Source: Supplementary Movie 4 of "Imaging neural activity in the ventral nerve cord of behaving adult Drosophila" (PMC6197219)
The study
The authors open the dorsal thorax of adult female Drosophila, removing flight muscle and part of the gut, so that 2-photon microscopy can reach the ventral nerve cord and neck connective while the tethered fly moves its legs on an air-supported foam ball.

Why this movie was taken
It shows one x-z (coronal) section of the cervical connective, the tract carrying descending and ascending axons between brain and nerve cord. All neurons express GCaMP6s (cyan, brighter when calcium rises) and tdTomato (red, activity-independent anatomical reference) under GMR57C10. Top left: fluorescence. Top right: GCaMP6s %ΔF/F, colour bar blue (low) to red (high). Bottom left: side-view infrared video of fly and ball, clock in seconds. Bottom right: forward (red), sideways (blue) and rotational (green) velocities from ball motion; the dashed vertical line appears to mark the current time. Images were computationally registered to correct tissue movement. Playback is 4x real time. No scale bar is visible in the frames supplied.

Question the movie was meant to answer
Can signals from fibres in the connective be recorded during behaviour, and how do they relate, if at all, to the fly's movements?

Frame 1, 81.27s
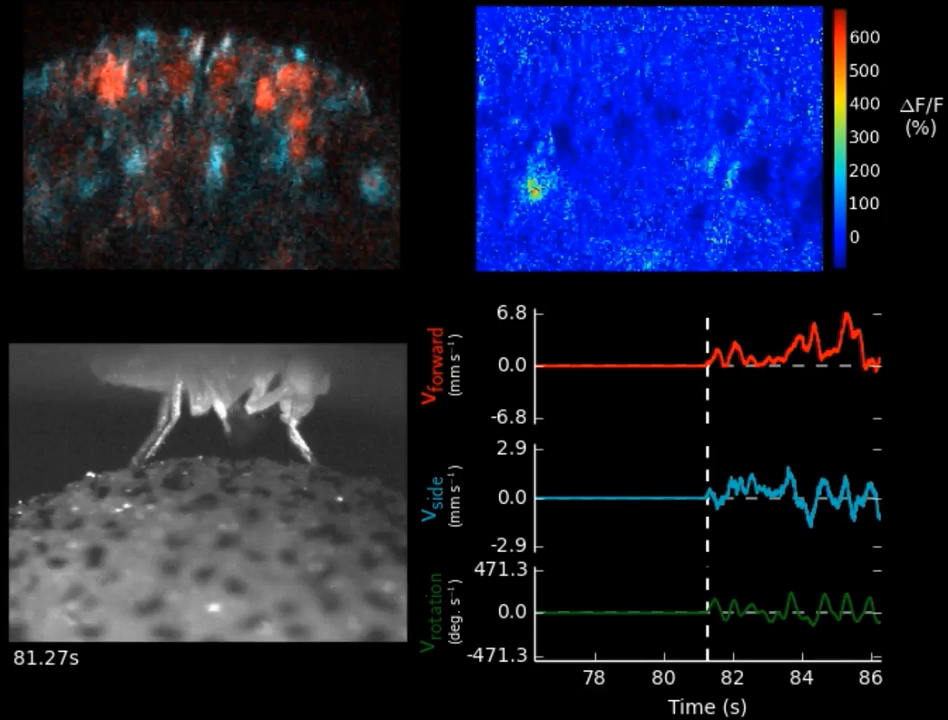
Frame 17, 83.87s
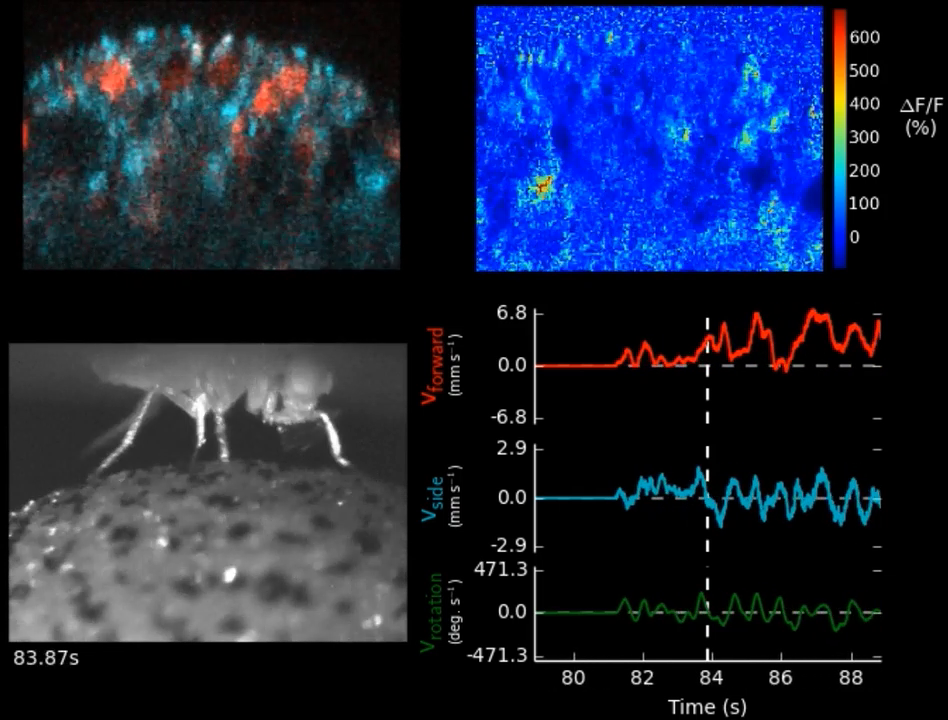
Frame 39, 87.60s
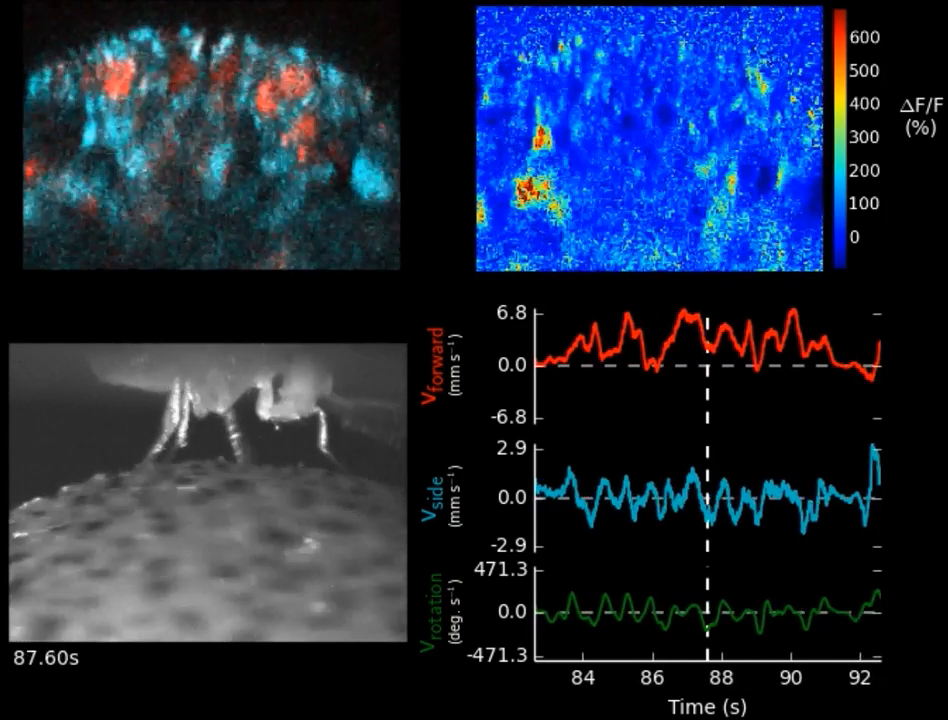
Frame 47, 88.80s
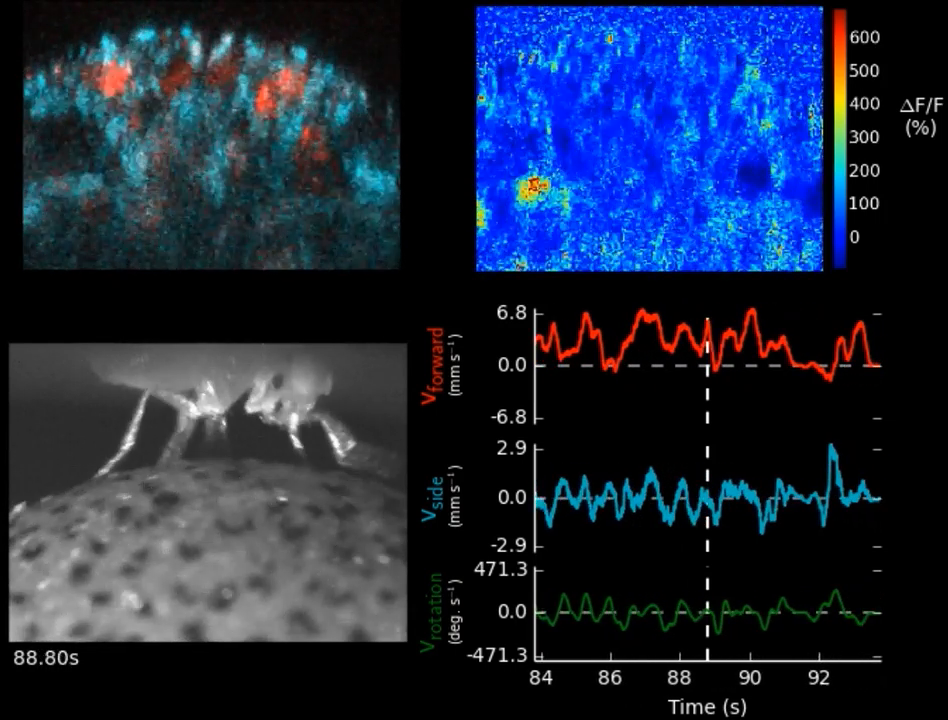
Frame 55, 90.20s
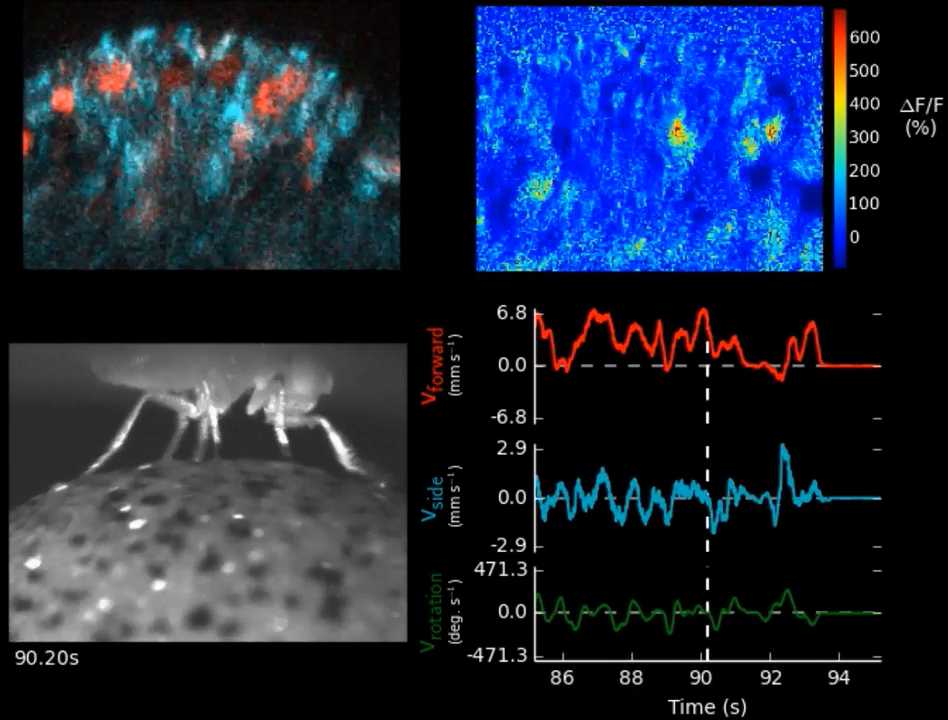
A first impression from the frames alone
A bundle seems to brighten in GCaMP6s at a matched moving position while its ΔF/F stays low or dark, a possible hidden active tract. Seen: this bundle is fairly dim at 81.27s and 100.16s, early in bouts, but large and bright at 86.27-88.70s, 93.47s and 149.93-150.96s, later in bouts. The tdTomato array beside it is similarly elongated at 81.27, 87.60 and 100.16s, so the tract appears to be in a roughly comparable configuration. The ΔF/F map shows a thin bright strip beside a dark patch, because the bundle has left its baseline pixels. Inference: comparing early with late in a bout at similar position partly separates calcium from displacement, and suggests real accumulation of activity that the map misses. The notes treat this region mainly as displacement, so it could be a false negative matching the false positive on the other side.

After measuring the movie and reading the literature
Bundle's jump in brightness is mostly tissue movement
A bright spot at the edge of the fly's neck connective is dimmer early in some walking bouts than later, but in large part because movement changes which piece of tissue is in view; the slow calcium rise that remains is about as big as that of the whole section and appears in the activity map whenever the tissue is back in its resting position.

A volume scan, the decisive test, does not exist for this recording, so neither the bundle's identity nor the direction of tissue shift can be known.

The first reader saw that a GCaMP-bright spot at the right edge of the connective is dim at 81.27 and 100.16 s but large and bright later, with similar neighbouring tdTomato, and proposed a tract that accumulates activity the dF/F map misses.

The difference is real: 88 and 68 in the two dim images, 139-201 in the six later ones measured. But the images are not matched at the bundle itself. The dim spot is small and carries tdTomato; the bright one is large and carries essentially none.

Timing agrees. The spot is bright just before it is dim: 179 to 68 in one image as the fly starts moving, with tdTomato falling too. Three of five detected onsets show such a fall; two do not, the fall after the weak 145.5 s start coming three seconds later. There are 16 one-step falls of more than 35% on two measures; tdTomato falls in 12, and brightness is back within a second in 10. GCaMP6s is too slow for this. The spot is also dim in 15 of 87 moving images when section-wide GCaMP is high.

A slow GCaMP change remains. In resting pose the bundle region dims 2.2-fold from just after the first bout to the long rest; tissue median is 1.78-fold and the bundle sits at the 82nd percentile. Section GCaMP follows movement (r 0.96), as in the one other movie opened. In resting pose dF/F here follows raw brightness (r 0.987, -34 to +41%), so the map does not hide it. During movement dF/F swings between about -35 and +240%, because displaced tissue is divided by another tissue's baseline.

Some results favour the first reader. In loosely matched moving images the bundle rises 2.9-fold against 1.3 for tissue, it correlates with section GCaMP (0.52, 46 images), and section GCaMP predicts it better than my pose measure. I therefore matched pairs on the bundle's own tdTomato and position as well. In 95 pairs with rising section GCaMP the bundle rose in 70, but by 1.13-fold against 1.20 for the section. It shares the general rise and does not exceed it. Displayed red is itself imperfect, since it falls as cyan rises.

Locomotion-linked activity and deformation in this same view are described by PMC9411199, and focal-shift artefacts by PMC7318612. The source paper shows only a still (Fig. 1g). What is left is a caution about reading pixelwise dF/F in this movie.

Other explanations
A. Bundle-specific calcium build-up hidden from dF/F (about 8%). For: (a)-(c) and (f) above; the dim-to-bright sequence occurs in 2 bouts (82-83.5 s, 148.4-150 s). Against: once the bundle's own red and position are matched the bundle rises 1.13-fold against 1.20 for the section (95 pairs); without the dimmest post-onset images, 1.10 against 1.18, bundle up in 57 of 81 pairs. Fast reversible falls; bright before onset; resting map agrees with raw brightness.
B. Display mixing as main cause (about 5%). For: displayed red falls as cyan rises everywhere, including a stable tdTomato landmark (r -0.59 at rest), so small red differences and a GCaMP/tdTomato ratio are unsafe. Against: cannot make GCaMP itself fall in one image, or red and GCaMP fall together at onset.
C. Cut-off at the image edge: at rest the bundle touches the edge. Contributes to size changes; part of the movement explanation. Remaining 2%: other.

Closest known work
Nearest: PMC9411199 (opened, passages): same x-z pan-neuronal connective imaging with tdTomato-based registration, deformation corrected, and activity fluctuations with locomotion; differs in GCaMP6f, implants and focus on caffeine waves; this bundle not mentioned.
PMC6197219 (opened): source.
PMC9605690 (opened, passages): descending axons in the connective, motion correction, pixelwise minimum baseline used for display only.
PMC10076225 (opened, passages): ascending neurons mostly encode walking; coronal sections chosen because of movement.
PMC10168698 (opened, passages): global rise with walking, brain.
PMC7318612 (opened, passages): focal-plane shift in running mice mimics activity.
PMC9518861 (opened, passages): two-channel motion correction, worm.
Left as new: only a worked example in this movie; no new biology.

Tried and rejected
A first dF/F decode read the wrong colour-bar column; redone, with panel mapping checked by correlation (0.84 for the squeezed full field). Peak tracking jumped to a neighbouring GCaMP spot at rest; replaced by a right-edge tracker plus a tracker-independent sum. GCaMP/tdTomato ratio not used, because displayed red is anticorrelated with cyan. Left dF/F cluster rejected as control because it also moves. My earlier list of onsets included a restart at 116.6 s; counts now use only detector onsets. Matching pose without the bundle's own face was superseded by a check.

